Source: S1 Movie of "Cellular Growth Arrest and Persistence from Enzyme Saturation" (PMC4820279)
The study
The authors model how making and using a metabolite affects growth, and test the models in Escherichia coli fed lactose as sole carbon source, at the population and single-cell level.

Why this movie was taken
It is the lowest lactose concentration (0.1 mg/ml) of a four-movie series (0.1, 1, 2 and 50 mg/ml). Cells are E. coli B REL606 lacI−, with a chromosomal PlacO1-GFP that is expressed constitutively in this strain. They were acclimatised to the same lactose concentration, then grown in a microfluidic chamber at 37°C with constant perfusion of fresh medium and air flow, 100x objective. Single-panel composite: bright field is shown in blue, GFP in green, red-channel fluorescence in red. The authors use GFP as a growth sensor, taking lower signal as faster growth. Red is the channel for propidium iodide, a dead-cell stain (stained cells look red or yellow); methods describe adding it at the end of experiments, so whether it was present throughout is unclear. Dark blocks are silicone supports. One frame every 2 min; no printed clock or scale bar.

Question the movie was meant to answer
How do individual cells grow at this lactose concentration, and how alike are they in GFP level and survival?

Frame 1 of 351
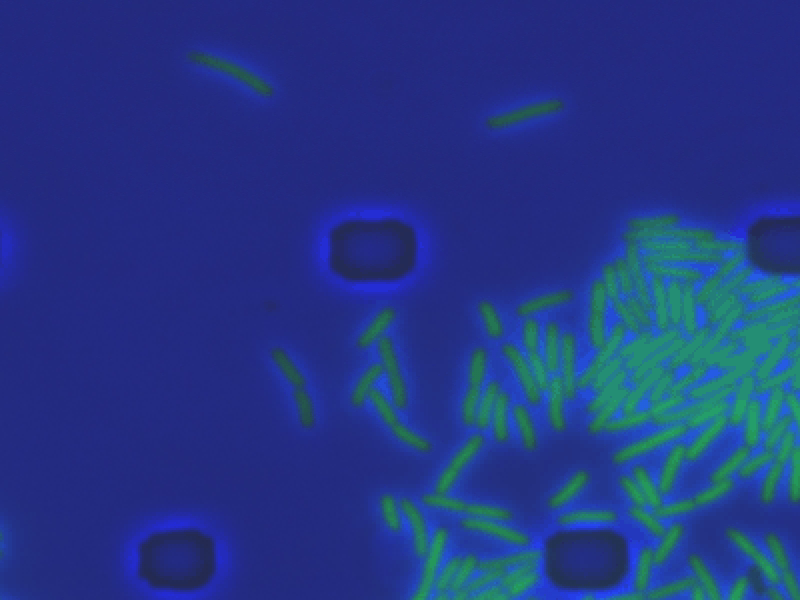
These are rod-shaped *E. coli* living on lactose alone, growing as a single layer between silicone supports while fresh medium flows past. The permease LacY brings lactose in by proton symport, and β-galactosidase (LacZ) splits it into glucose and galactose, which fuel energy production and biosynthesis. Because these cells lack the LacI repressor, they should make the lac proteins without needing an inducer, so differences between cells need not reflect lac induction. The same loss of repression keeps PlacO1-GFP on. GFP is stable and lost mainly by dilution as a cell enlarges and divides, so a dimmer cell is probably a faster-growing one. At 0.1 mg/ml, sugar uptake may limit growth, and the experiment asks whether acclimatised cells all cope alike.

The population already looks established: a packed colony of aligned rods has formed beside one support, with looser cells around it and two solitary cells in open space. Some rods are long or joined end to end, as expected before or just after division. Nearly all visible cells carry GFP; one small dark body near the lower support lacks it and may be a dead cell or debris. None shows clear propidium iodide signal, although that means little for survival if the dye is absent. The solitary cells are dimmer, perhaps from faster growth, but light from crowded neighbours also brightens the colony.

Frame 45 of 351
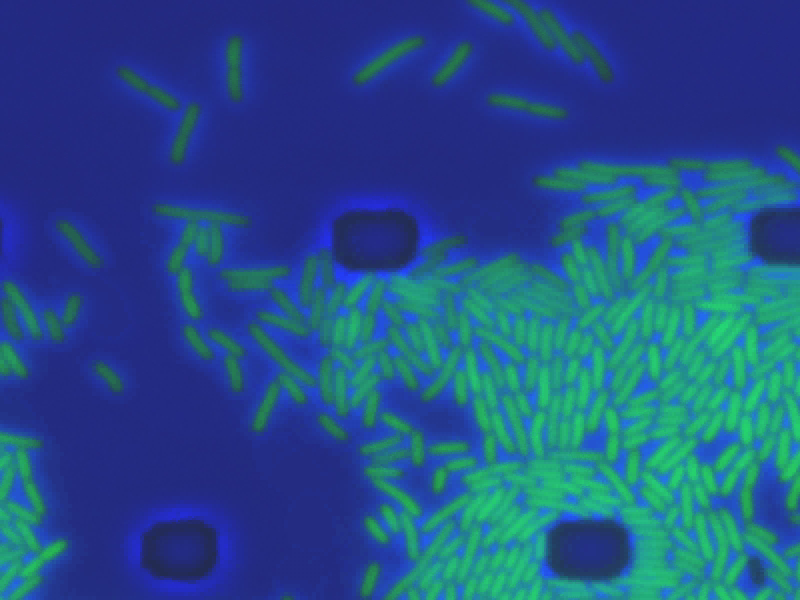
The cells are growing and dividing briskly on 0.1 mg/ml lactose. Rods in open medium give the cleanest rate: several lengthen with doubling times of very roughly 75 to 100 minutes, and one stays in place through a full cycle, from birth about 16 minutes in to a deep waist at the end. Over the 88 minutes the clusters thicken and merge, filling most of the gap between the upper colony and the cells around the lower support. Growing rods push neighbours outward and align side by side, bending around that support. The occupied area slightly more than doubles, although cells also move and some enter or leave the view.

GFP becomes less uniform: many interior and lower cells brighten, while cells along the upper edge and in the open space stay dimmer. Low signal in these open-medium rods fits their fast dilution. By the same reading, growth is slower in the crowded part, probably because neighbours deplete lactose or oxygen before they reach it. Light from neighbours contributes, but some loosely spaced cells near the lower support are also bright, so crowding glow alone seems insufficient. No cell shows clear propidium iodide signal, so this is not yet evidence of death.

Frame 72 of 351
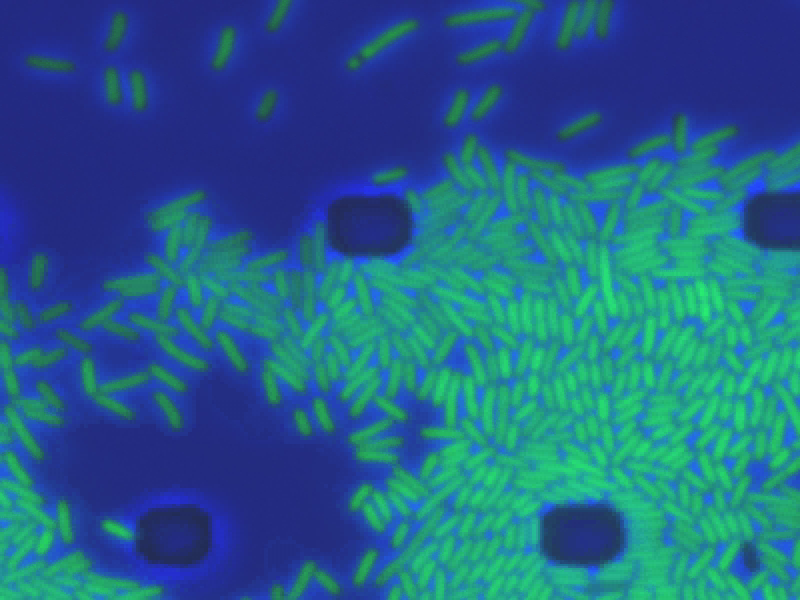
The colony keeps growing for another 54 minutes, and its growth front moves into open medium. Rods fill the notch between the two upper supports, first from its floor and then as a continuous front, while loose clusters on the far side thicken and reach the neighbouring colony. Growth and division probably supply most of this push, with some cells drifting in.

In open medium the cells already grow unequally. Some isolated rods lengthen with doubling times of about 80 to 120 minutes. By contrast, a constricted rod splits early into two short daughters that lengthen by only about a tenth to a fifth over the next 46 minutes, although their mother needed under 80 minutes for her cycle. A long rod nearby pinches off a small round body at one pole after about 20 minutes, possibly a minicell from misplaced division, and the remaining rod then stops lengthening. So low GFP does not guarantee fast growth in a given cell here.

GFP remains highest in the crowded interior and lower at the advancing edge, consistent with nutrient or oxygen depletion inside. One rod beside the lower support is nearly alone yet bright, so cells also differ individually. No clear propidium iodide signal appears.

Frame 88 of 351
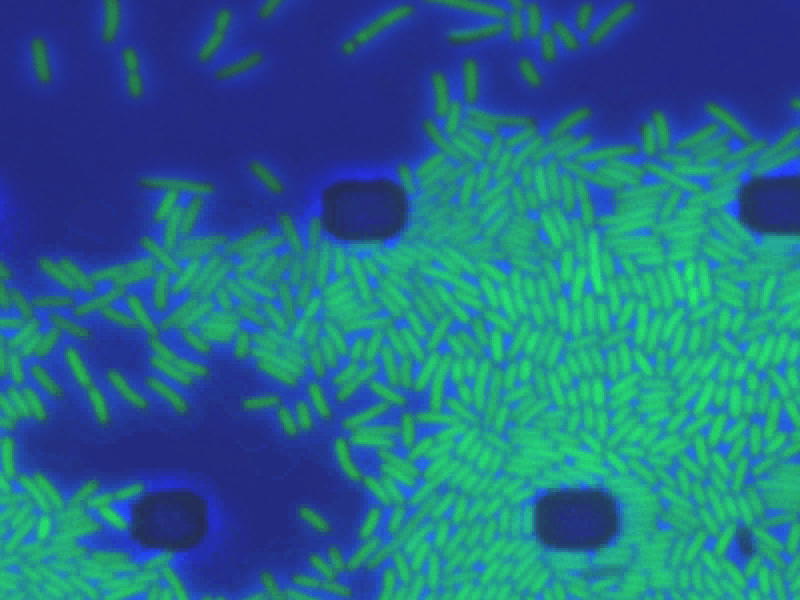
The colony now grows mainly at its margins, while much of its bright interior barely rearranges. Relative to the supports, a conspicuous long, bright rod and the neighbouring row of parallel rods keep almost the same places for 32 minutes. One bright rod in that row has just divided and its two halves separate early in the interval, so interior growth there is slowed rather than stopped. This supports reading high GFP as slow dilution, probably because lactose or oxygen runs short, though packing may also restrain the cells.

The edge is more dynamic. Rods advance slightly further beyond the upper supports, the loose cluster thickens, and the bright rod beside the lower support gains neighbours. In open medium, a dim rod from a side-by-side pair lengthens and develops a waist, so it is close to dividing; its partner leaves partway through. Such movements show that drift or swimming also changes local numbers. The long rod with the polar body still does not divide, despite being uncrowded. No clear propidium iodide signal appears.

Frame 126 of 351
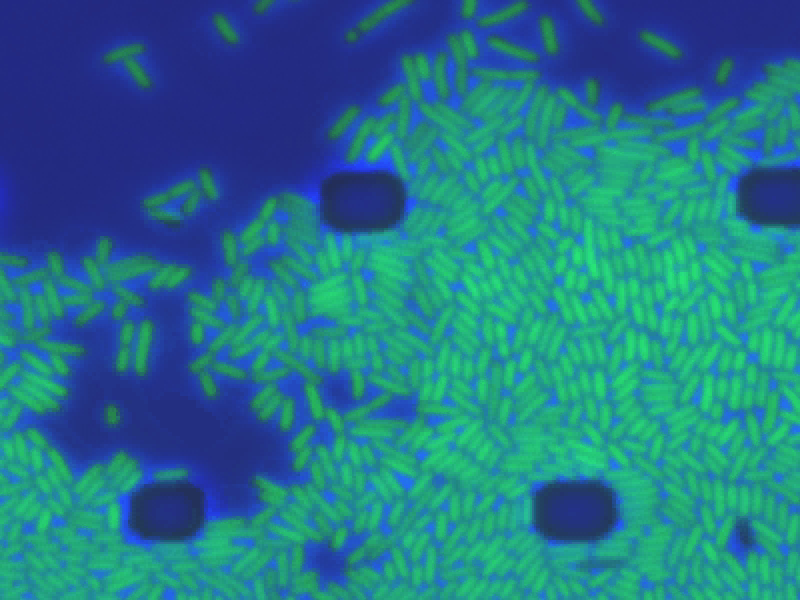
The colony's outer margin keeps expanding over these 76 minutes: rods pile beyond the upper supports and begin wrapping around the corner of one, while cells below pack the gap between the two lower supports. Deep inside, the long bright rod holds nearly the same place, still consistent with slow growth where lactose or oxygen is probably depleted.

On the looser side, cells move as well as grow. The layer bridging the two clusters first loosens, regroups, and then breaks apart late, opening a channel. Long joined rods and a lone cell leave the clearing within minutes, far faster than growth could move them, so swimming or flow must contribute.

One bright rod stays lodged beside the lower support for about 50 minutes without obvious lengthening, while dimmer rods lie close by. Its GFP therefore probably reflects slow dilution in that individual. No clear propidium iodide signal appears, so slow growth here is not visibly accompanied by death.

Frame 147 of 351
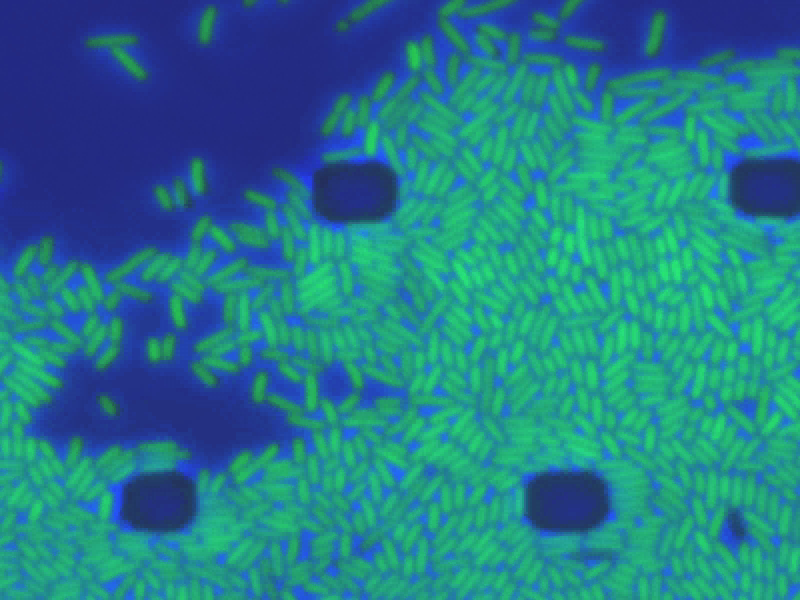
The population keeps filling free space by two processes at very different speeds. Along the open-medium edge, rods gradually thicken the layer beyond the upper supports, as steady growth and division would. On the looser side, cells reconnect the two clusters, separate and then rejoin within minutes, so the channel noted earlier was not a lasting break. The side-by-side rods in it leave, and cells close a small gap between the lower supports within about 6 minutes; such speed points to flow, swimming or pushing by neighbours.

Two touching rods in open medium stay put long enough to show growth itself: over 42 minutes each lengthens by very roughly a quarter without dividing, implying a doubling time somewhat over two hours. A short cell alone in the clearing elongates even less. Growth has therefore slowed even where cells are uncrowded, compared with about 75 to 100 minutes in the first open-medium rods. The isolated rods, though still dimmer than the colony, also carry about one and a half times the GFP of those first rods, as slower dilution predicts.

The bright parallel rods beneath the upper support hardly rearrange, consistent with slower interior growth. No clear propidium iodide signal appears.

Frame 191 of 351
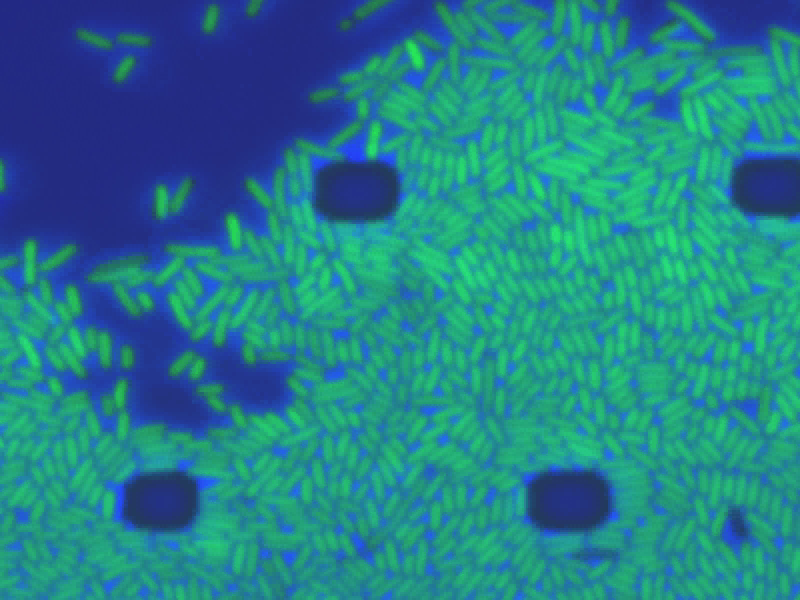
The solitary pair in open medium now completes a growth cycle. Each rod elongates and then divides: one leaves a single short daughter in place by about 58 minutes, the sister apparently lost to flow or swimming, and the other yields two end-to-end daughters by about 74 minutes. The pair itself was apparently born around frame 91, so this generation took nearly three hours, about twice as long as an open-medium cycle early in the movie. Isolated cells therefore still proliferate, but ever more slowly, and their GFP is higher than in the first isolated rods. The long rod with the polar body still shows no division.

Two bright rods beside the left upper support, at the colony edge, stay lodged for 88 minutes with no clear lengthening or division, while dimmer neighbours turn over around them. Crowding cannot easily explain that, so they are probably slow-growing individuals.

The clearing shrinks as cells advance from below and the side, and the bridge above it opens and later rejoins. The bright parallel block beneath that support, earlier described as hardly rearranging, breaks into differently oriented rods, so neighbours' pushing reaches there and its stillness was weak evidence of slow growth. No clear propidium iodide signal appears.

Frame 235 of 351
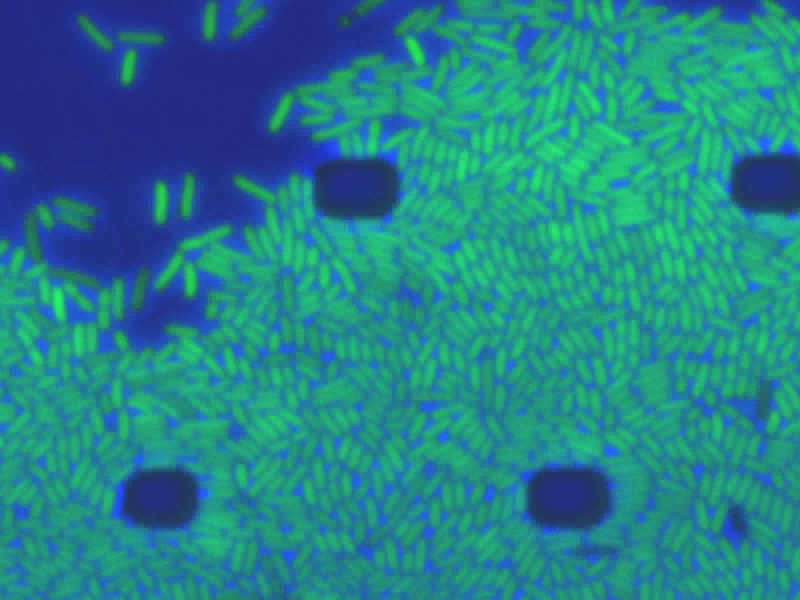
The three daughters left in open medium by the last division each lengthen by roughly a third in 88 minutes without dividing, implying a doubling time of very roughly three to four hours. The side-by-side pair nearer the colony also lengthens without dividing. Isolated cells in the first hour and a half doubled in about 75 to 100 minutes in the same medium supply, so 0.1 mg/ml lactose cannot by itself explain this slowness. Depletion by the larger surrounding population, accumulated waste or light stress are possible. As these cells slow, their GFP rises, most clearly in the lowest of the three, as weaker dilution predicts.

The population still closes the inner clearing, mostly in the first hour, as rods advance from below. The loose bridge above it breaks up, with cells drifting or swimming away. The colony lip beyond the left upper support extends outward, where one conspicuously bright rod remains nearly unchanged among shifting neighbours.

Inside the colony GFP instead falls, and equally packed cells lower down are dimmer than those between the upper supports, so depletion and slow dilution alone are too simple. In the right-hand colony one rod that stays in place loses most of its excess GFP over the local background within about an hour, leaving a dark, rod-shaped body. Leakage through a failing envelope is likely, but no clear propidium iodide signal accompanies it.

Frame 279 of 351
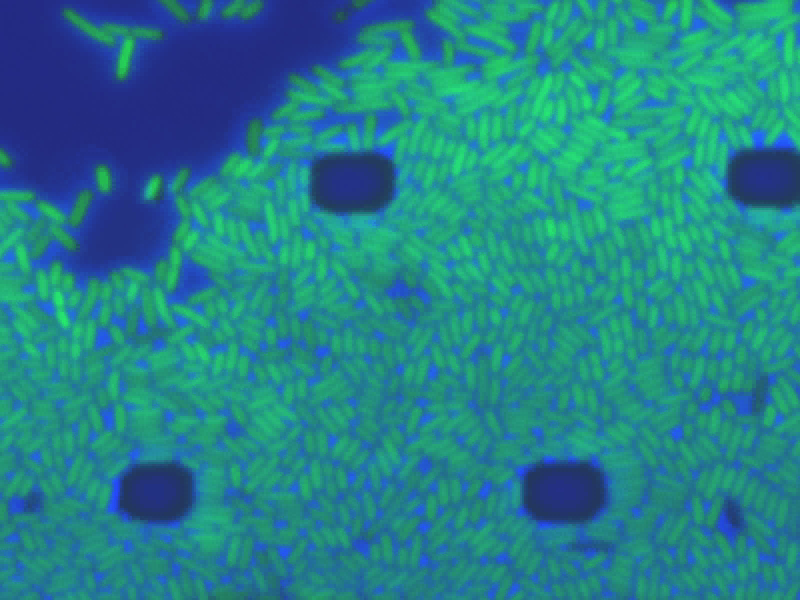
The population seals the flank of the left upper support, joining its outer lip to the cells below. Most of this happens within about 30 minutes, when several rods gather along the gap. That is much faster than the isolated cells grow, so flow, swimming or neighbours' pushing probably brought them in. The new front then advances slowly, while the clearing shrinks to a pocket.

The isolated trio keeps lengthening until its cells touch. One rod shows a clear waist by the end and is about to divide; the other two do not yet. Their cycle has thus lasted well over three hours. In the pair near the colony, one rod develops a waist and apparently divides, leaving short cells that shift apart.

The conspicuously bright rod in the lip loses roughly a quarter of its GFP, mostly within about 20 minutes, yet keeps its place and does not visibly lengthen. Dilution by growth cannot explain that, so leakage or another failure of the cell is more likely. A cell beside the left lower support loses most of its signal within about 20 minutes and stays as a dark body, which suggests lysis or leakage. A gap with dim cells widens below the upper support. No propidium iodide signal marks these cells, which says little if the dye is absent.

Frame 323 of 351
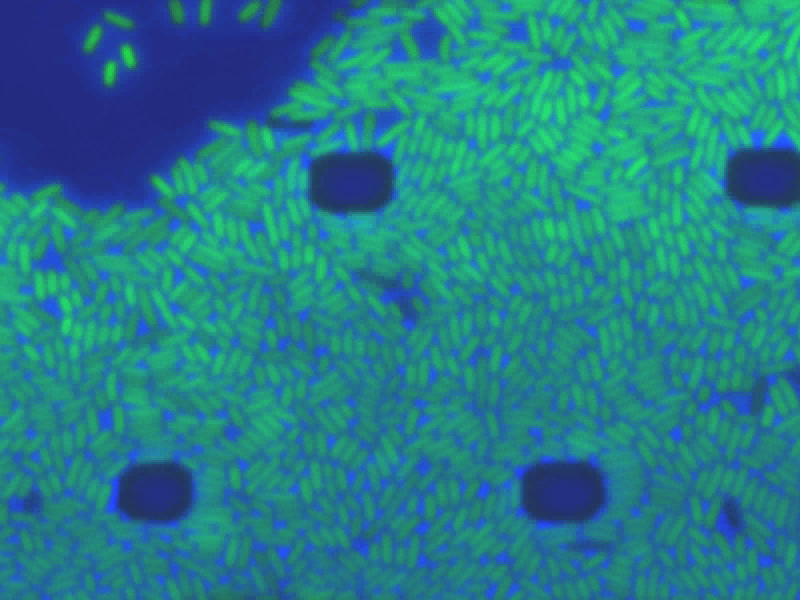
The isolated trio in open medium finally completes its slow cycle, and all three rods divide. The rod with the waist separates within about the first 20 minutes, and the other two about 35 to 48 minutes into this interval. The six short daughters shift apart; one vanishes as a long, dim rod passes about an hour in, another wanders off near the end, and four remain. The mothers were born around frames 175 to 180, so birth to division took about 3.5 to 4 hours, roughly three times as long as an early open-medium cycle. Cells here have slowed progressively under a constant lactose supply, and the trio's daughters are among the brightest isolated cells seen, as weak GFP dilution predicts.

The population also erases the inner clearing. Rods shrink the pocket, then cover it in the last 15 minutes or so, making a continuous front. The late rush is too fast for such growth rates, so pushing, flow or swimming probably helped. Long, dim rods line the outer lip for about 50 minutes and then leave.

Below the left upper support, a rod beside the widening gap fades over about 40 minutes into a dark body, so it is probably losing GFP through a damaged envelope. Another dark body shows in the outer lip just before the end, as cells rearrange there; it could have been carried in or have lysed on the spot. No clear propidium iodide signal appears, which is uninformative if the dye is absent.

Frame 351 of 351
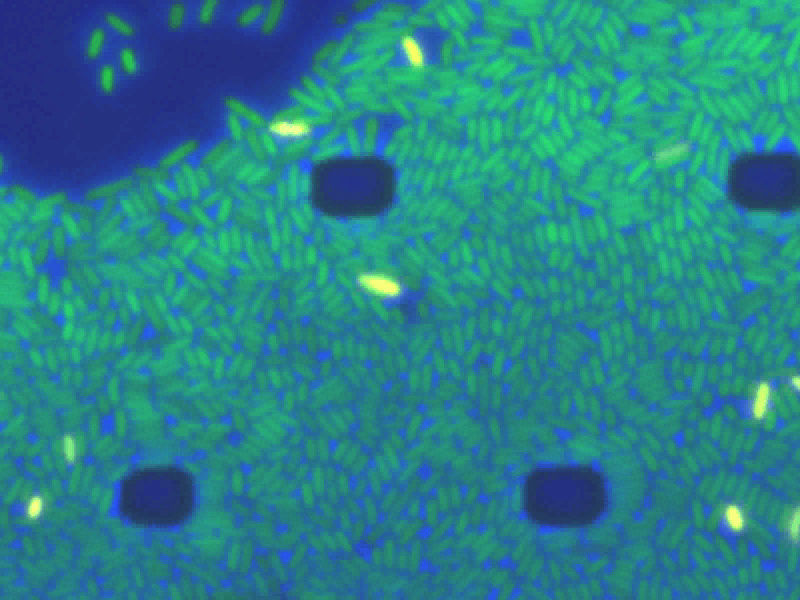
Dead cells now reveal themselves. Propidium iodide first appears about 22 minutes into this interval, reaches several separate rods within another 4 minutes, and marks ten by about 36 minutes. The dye enters cells whose membranes have failed and binds DNA. Such sudden staining at scattered sites suggests the dye was added then, as the methods describe, rather than a wave of deaths.

Most strongly stained rods were dark bodies already, including one beside the gap, one in the outer lip, one beside the left lower support and others in the right-hand colony. These cells had lost GFP, probably by leakage, before staining; their new signal in the GFP channel is probably dye bleed-through. A second dark body beside the gap does not visibly stain. The formerly bright rod in the lip also stains: it had not grown, then lost part of its GFP, and now proves dead, so its long-lasting brightness was not simply healthy slow growth. Two weakly stained rods still carried ordinary GFP, so they may be only recently damaged.

Ten stained cells are somewhat under 1% of the roughly 1,300 or more in view. The isolated short daughters and most high-GFP cells exclude the dye, so slow growth here mostly coexists with intact membranes.

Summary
E. coli* feeds on lactose that LacY imports and LacZ splits, and the cells convert this supply into elongation and division. From 0 to about 3 h, scattered rods and one packed colony merged around the supports. The margins then kept advancing, while growth, pushing by neighbours and drift or swimming closed the inner clearing by about 10.6 h. Isolated rods in open medium gave the cleanest measure of growth, and they slowed steadily: doubling took mostly 75 to 100 minutes at first, a generation born near 3 h took nearly 3 h, and daughters born near 5.9 h took 3.5 to 4 h. Their GFP rose about two- to threefold as they slowed. In the packed interior GFP rose for the first 3 h, then fell by about a third, most clearly in the lower colony, while those cells became nearly immobile. Several single cells lost their GFP abruptly from about 7 h. At about 11.1 h propidium iodide, probably just added, revealed ten dead cells, most of which had already gone dark. The final population was nearly confluent, with mostly intact membranes.

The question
The movie answers much of this. Cells proliferate at 0.1 mg/ml lactose, at first briskly (frames 6 to 49) and later with a cycle near four hours (birth at frames 175 to 180, division by about frame 303). Constant lactose alone does not explain the slowing; depletion by the growing population, waste or light stress could. GFP differs only by about a tenth between neighbouring packed cells and more by location, with no sharply separate bright and dim populations, although a few edge rods stood out. In uncrowded cells GFP behaved as a growth sensor over time, rising as doubling slowed (frames 45, 147, 235 and 323). It failed in the packed interior, where signal fell without visible room for dilution, and in dying cells. Survival looks high: ten cells stain, somewhat under 1% of those in view (frame 351), although dead cells could have washed away. Growth inside the colony was not measured cell by cell, and comparison between concentrations needs the other movies.

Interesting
The packed cells lose GFP signal from about frame 100 onward, although after frame 147 they shift only a few hundredths of the field per hour, so growth dilution is an unlikely cause. Isolated cells brighten over the same time, which argues against general bleaching or a dimming lamp. Oxygen shortage could block GFP maturation; in *E. coli* biofilms GFP signal departs from biomass after about 5 h and follows oxygen shortage (PMC6037777). My confidence is moderate. Varying oxygen, or using an oxygen-independent reporter, would test it.

One conspicuously bright rod in the outer lip stayed in place without growing from about frame 147, lost about a quarter of its GFP mostly between frames 245 and 255, and finally stained. High GFP here preceded death, so a bright, non-growing cell may already be failing. A second such rod nearby faded too but did not stain, so one case proves no rule. Having dye present from the start would date each death.

Cells become shorter: most rods at frame 1 are about twice as long as interior cells at frame 351, and isolated daughters are also born shorter, while the supports keep their size. Fast-growing *E. coli* are known to be larger than slow-growing ones (PMC3723540), which fits the slowing seen here, although size is reported to change little once doubling exceeds 90 minutes (PMC6222050). I am confident of the shortening, less of the cause.

A dark body in the right-hand colony keeps its place from frame 1 and then stains, so that cell probably died before filming. At least four others carried GFP first and went dark between about frames 201 and 331, so the final stain mixes old and new deaths.

